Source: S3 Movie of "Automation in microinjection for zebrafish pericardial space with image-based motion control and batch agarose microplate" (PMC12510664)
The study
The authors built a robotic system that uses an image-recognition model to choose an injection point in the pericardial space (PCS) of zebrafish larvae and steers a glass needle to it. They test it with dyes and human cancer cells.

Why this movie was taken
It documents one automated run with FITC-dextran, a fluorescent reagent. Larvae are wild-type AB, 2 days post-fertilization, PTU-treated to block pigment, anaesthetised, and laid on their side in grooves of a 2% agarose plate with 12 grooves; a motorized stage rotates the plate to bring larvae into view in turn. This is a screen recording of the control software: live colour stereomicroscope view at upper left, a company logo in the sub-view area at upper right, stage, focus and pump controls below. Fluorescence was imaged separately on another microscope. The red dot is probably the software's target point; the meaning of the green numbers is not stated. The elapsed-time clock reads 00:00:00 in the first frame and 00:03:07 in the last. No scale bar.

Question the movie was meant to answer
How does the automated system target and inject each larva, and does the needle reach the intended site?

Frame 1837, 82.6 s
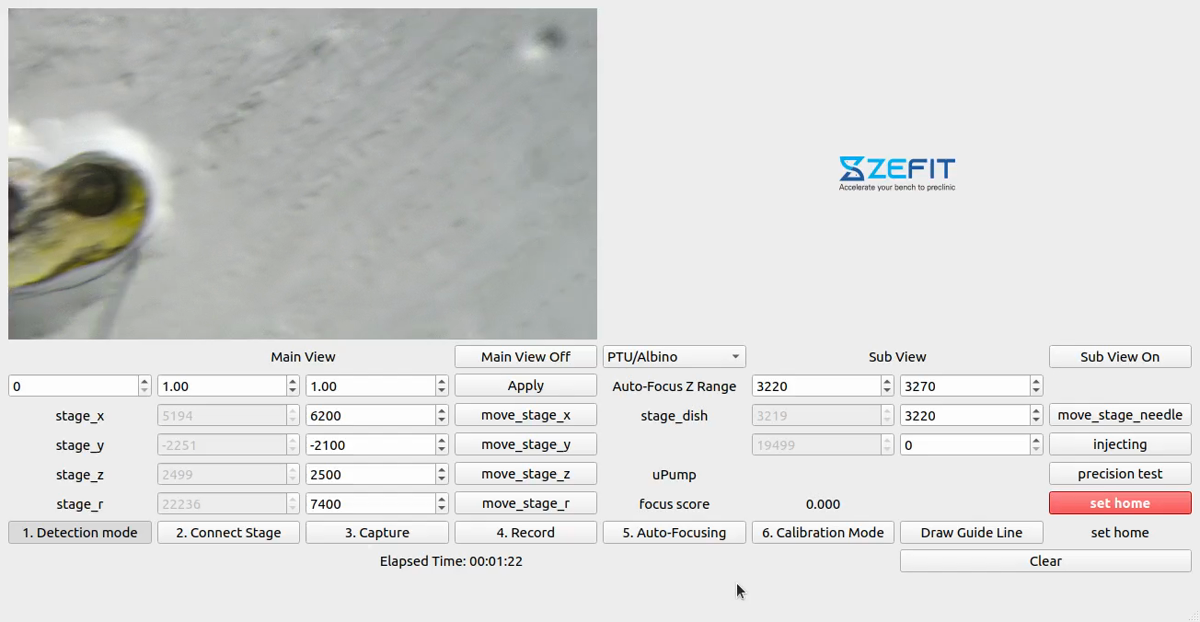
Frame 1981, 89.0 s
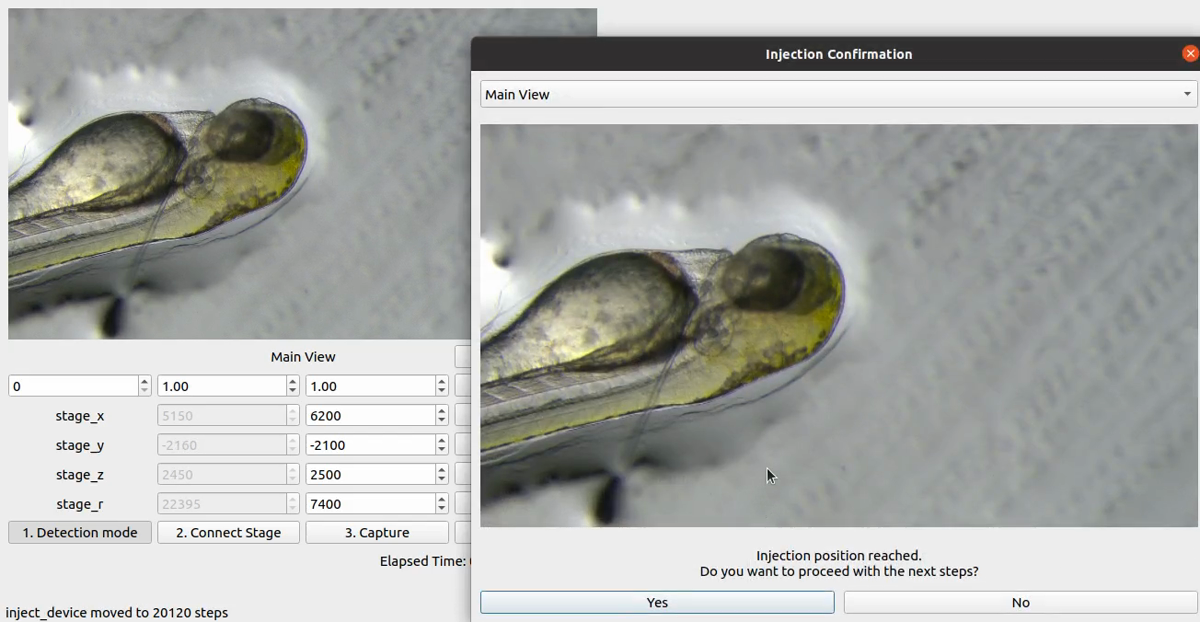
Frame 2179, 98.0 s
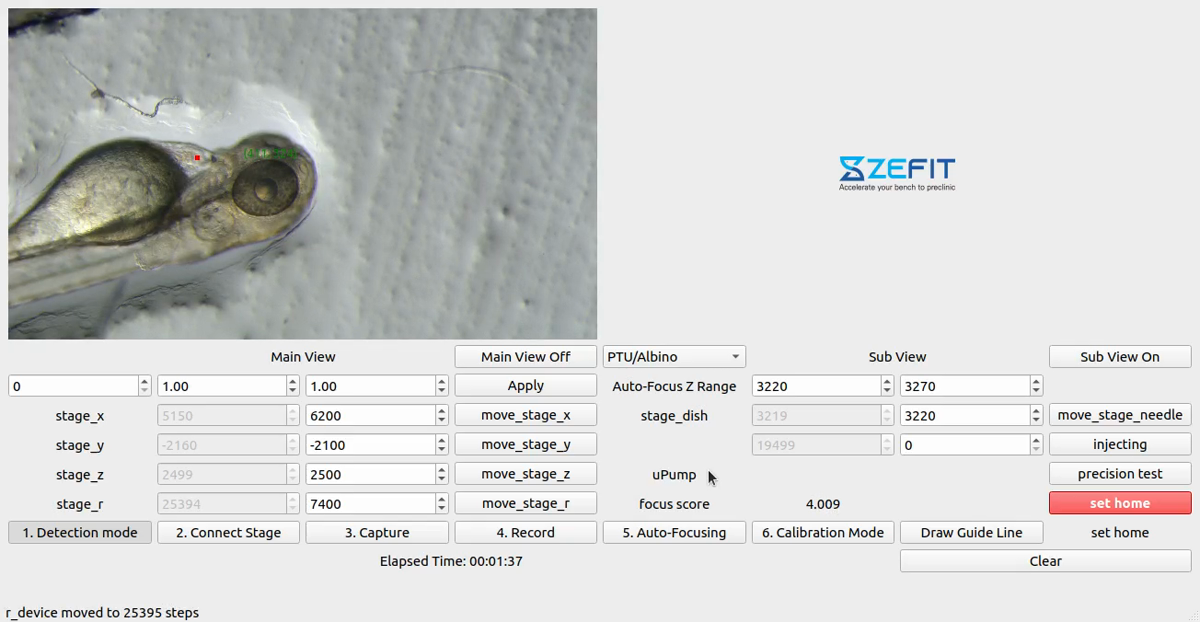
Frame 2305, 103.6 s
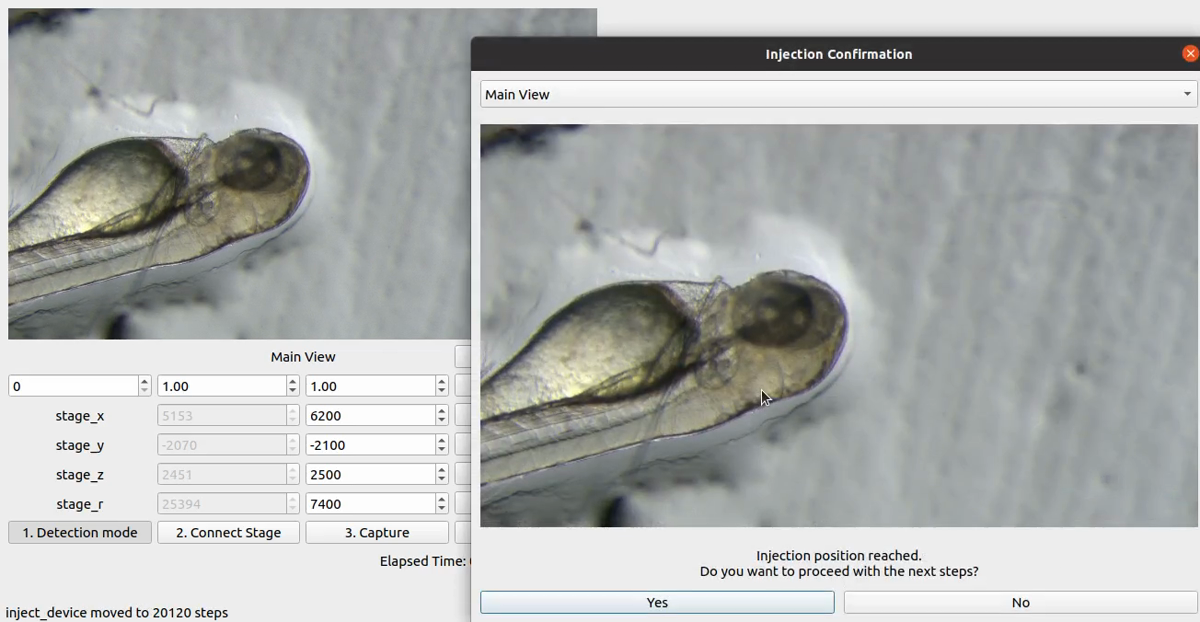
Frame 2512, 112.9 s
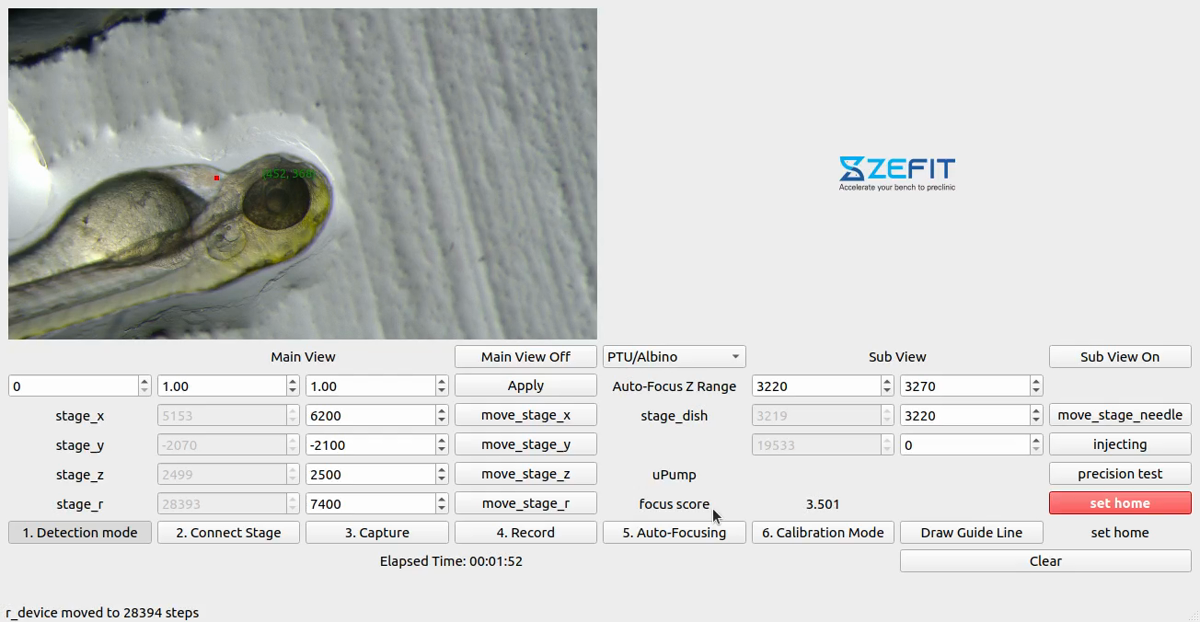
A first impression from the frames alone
Pericardial space deepens while the needle is still, a bright-field sign of delivery. Seen: the clear depth beneath the ventral wall grows by about a fifth to a third while the injection axis is stationary, and the space stays larger after the needle leaves. Inference: a closed, thin-walled cavity that enlarges without needle movement is most simply receiving fluid. Slow viscoelastic return of the yolk and head is the rival. If fluid is the cause, wall displacement could score delivery of colourless or fluorescent reagents in real time, before fluorescence imaging.

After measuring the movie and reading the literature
Heart cavity jumps wider when injected fluid enters
In half of the larvae in this movie (6 of 12, including the four nominated) the fluid space around the heart became deeper while the needle was held still and stayed deeper afterwards, and in two sister movies with coloured dye the same jump came with the dye in 17 of 18 readable larvae, but no run without injection exists to prove the cause.

What is missing comes first. No pump-off or needle-only run exists among these movies, the pump command is not displayed, and S3 Fig does not say which panel is which larva. The cause in this movie is therefore inferred.

The pericardial space of a two-day larva is a thin-walled wedge bounded by skin, yolk and head. The first reader saw it deepen in larvae five to eight while the needle rested. That is correct in 4 of 4: the gap between yolk edge and ventral wall rose 18-29% by the median of the last three hold frames. L3 and L11 rose similarly; L9 and L12 did not change, so the measure can return zero.

Early in the hold, yolk and wall move together, which is recoil. Then the gap jumps by 5.5-6.5 px within one 0.31 s sample in 5 of 12 larvae (L3, L5-L8). In L3, L6, L7 and L8 the wall turns outward while the yolk edge recedes; L5 does not fit, its yolk edge drifts back. After the needle left, 6 of 12 larvae (L4-L8, L11) were 16-54% deeper than before it arrived, L1 and L10 slightly deeper, and L2, L3, L9 and L12 not. In L5 and L8 the gap was already shrinking.

Sister movies supply a label. With phenol red, the yolk edge recedes 6-15 px in the frame in which dye appears in 9 of 9 readable larvae. With trypan blue, it recedes 3-7.5 px in 8 of 9; one larva took up dye without recession. In the trypan larva whose status text I read, the needle stood at 20120 steps for 27 frames before dye appeared. Yolk texture deeper in moved at most 0.6 px, so the shift is local and may be partly optical.

Fluid entry is the best explanation of the late jumps, at about 82%; recoil adds to the early change.

The proposed delivery score is weaker. Eleven of twelve larvae on this plate were dextran-positive, yet four show no lasting gain, so at least three positives are missed. False positives are untested. If panels followed plate order, the dextran-negative larva would be L3, which did jump.

The paper, in the passages read, scores delivery by visible reagent or fluorescence and reports no geometric measure. Two other papers read by keyword and four searches gave no equivalent. Swelling of an injected closed cavity is expected; what is new is only its measured timing. It is a modest technical point.

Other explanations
(a) Slow elastic return of yolk and head after back-off: seen in the first 0.3-1 s of the hold, when both edges move together, and in L10's smooth drift. Not expected to give late one-sample jumps, wall reversal or a depth above the pre-needle value. About 12% as the main cause of the late jumps; only a pump-off run would exclude it. (b) Rolling or refocus of the larva: stage_z constant in the frames viewed and the view kept updating, but a small roll could alter before/after gaps. About 5%. (c) In S1/S2, dye or refractive change mimicking edge recession: I used the channel each dye absorbs least, but the small yolk-texture motion leaves this partly open. (d) Blood or heart filling: red material is already in L10's space before injection; a minor contributor elsewhere cannot be excluded. (b)-(d) were not separately tested.

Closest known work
Nearest opened: the source, PMC12510664 (read in part): same movies, delivery judged by dye or fluorescence; what is left as new is the measured depth change and its timing with dye. PMC13055049 (opened, keyword passages only): automated zebrafish xenograft injector; the one passage returned names pericardial space as a future site and gives no swelling readout. PMC8551382 (opened, keyword passages only): pericardial-region injection at 3 dpf with dextran-rhodamine tracer; no inflation readout in passages returned. Not opened, search summaries only: PMC8190279 (pericardial cavity injection and fluorescence), PMC11842578 (force sensing of puncture), PMC10825123 (vision-based injection robot). That an injected closed cavity swells is general knowledge. Four searches are not exhaustive.

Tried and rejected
Matching S3 Fig panels to larvae: rejected, order not stated. First dye location in S2 locked on the dialog icon in 4 larvae and was redone in a restricted area. Yolk texture motion as a dye-free check came out near zero (0.0-0.6 px) and does not support bulk yolk displacement. Change from dialog opening was rejected because needle motion itself alters the gap. S4/S5 opened but not measured: moving, partly off-screen dialog. No calls were left for further tests.

